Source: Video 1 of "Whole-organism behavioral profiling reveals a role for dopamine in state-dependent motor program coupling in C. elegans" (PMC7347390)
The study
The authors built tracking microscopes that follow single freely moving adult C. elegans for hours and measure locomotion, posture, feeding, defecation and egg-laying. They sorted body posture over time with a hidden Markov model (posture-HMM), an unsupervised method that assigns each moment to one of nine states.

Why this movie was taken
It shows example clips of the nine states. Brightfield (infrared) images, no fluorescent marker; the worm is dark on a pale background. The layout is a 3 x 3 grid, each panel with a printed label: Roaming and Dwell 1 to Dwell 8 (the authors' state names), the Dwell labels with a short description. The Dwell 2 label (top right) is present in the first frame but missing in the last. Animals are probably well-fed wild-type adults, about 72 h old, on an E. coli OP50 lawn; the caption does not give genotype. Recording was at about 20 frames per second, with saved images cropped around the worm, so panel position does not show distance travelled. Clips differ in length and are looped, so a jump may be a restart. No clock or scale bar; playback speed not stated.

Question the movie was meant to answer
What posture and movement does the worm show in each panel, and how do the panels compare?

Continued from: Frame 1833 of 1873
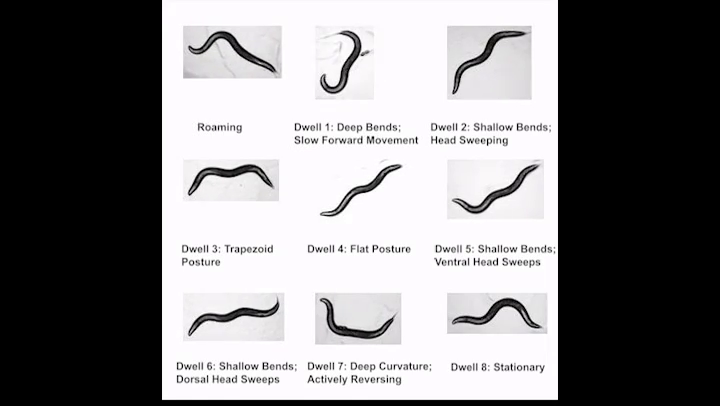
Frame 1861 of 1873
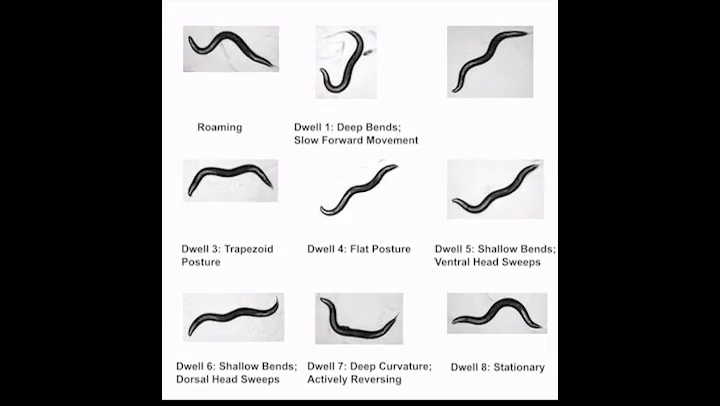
The moving worms differ in whether a head bend goes on to recruit the trunk. The roaming worm's head tips further and its counter-bend deepens behind it, while the older anterior bend settles slightly tailward. Head motor neurons probably start this bend and B-type neurons relay it. Dwell 1 unhooks its head tip, leaving the deep curve behind the head as its tail draws slightly nearer the object, a forward threading of about 4% of a body length. Both are replayed sequences, so neither is new support.

Dwell 4 steadily curls its head from nearly straight, and Dwell 2's head tip turns outward. Dwell 5's head tip flicks slightly to and fro about straight, without a full curl. Their trunks barely change, so head muscles are probably cycling without driving a body wave.

Dwell 7 keeps its head tipped outward and hardly advances, so its forward creep is slowing; no reverse wave appears in this short stretch. Dwell 3 and 6 change little, and Dwell 8 holds its arch.

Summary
Each adult sets its posture through dorsal and ventral body-wall muscles pulling against a pressurised cuticle. From other work, head motor neurons bend the head, B-type neurons relay bends tailward for forward crawling, and A-type neurons drive backing (PMC5780044). Against lawn marks the worms form a graded series. The roaming worm crawled about 3.6 body lengths in one clip of about 1,500 frames, with deep and shallow waves, and probably laid an egg at frames 693-697. Dwell 1 threaded slowly through one deep bend, about 40% of a body length per 304-frame clip, while its head flexed faster. Dwell 2 and 3 crept forward 8-10% per clip as trunk bends drifted tailward; Dwell 5 and 6 mainly swept the head, creeping 2-5%. Dwell 4 stayed flat with head curls and made no clear advance. Dwell 7 crept forward about 14%, then backed about 6%, before restarting near frames 337, 673, 1009, 1341 and 1677. Dwell 8 kept its arch throughout.

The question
The movie largely answers the question. Posture differs clearly: deep bends in Dwell 1, shallow trunks in 2, 4, 5 and 6, a flat-topped arch in 3, a broad curve in 7 and a fixed arch in 8 (frame 1). Strong whole-body waves mark roaming and Dwell 1 (frames 1-305, 609-1065); head sweeps dominate 2, 5 and 6, though 2 also creeps. Dwell 4 was flat but not still, because its head curled (frames 1065, 1861). Dwell 7 did reverse, but only briefly at the end of its clip (about frames 305-333, 641-669 and each repeat): its bends shifted headward and the lumps beside it moved nearer the head. Most of its clip was forward creep. The ventral and dorsal head sweeps of 5 and 6 rest on the labels. Playback rates may differ between clips, so speeds are approximate, and one looped animal per panel cannot show how general the states are.

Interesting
1. The roaming worm probably laid an egg without stopping. A bump appeared at mid-body within four frames, slid to the tail and stayed on the lawn, while pace fell from about 35% to 10% of a body length per 100 frames before recovering near frame 950. VC motor neurons slow locomotion around egg release in other work (PMC5142809), but this slowing lasted longer and the worm was also slow early in the clip. I am fairly sure of the egg, unsure of the cause. Aligning speed to many egg-laying events, with VC silencing, would test it.

2. Dwell 7 switched from forward creep to a short backing that undid less than half its advance. A handover from B-type to A-type drive is likely, but one replayed event cannot show what triggers it. Many Dwell 7 bouts, with calcium imaging of the AVA command neurons and A-type neurons, could show whether backing defines the state.

3. Dwell 1's head flexed several times while its deep trunk bend moved only slightly. Head and trunk rhythms may be separable, with the trunk following selected head bends. I am fairly sure of the mismatch, less so of the cause. Curvature phase could be measured across many animals, with imaging of head and B-type motor neurons.

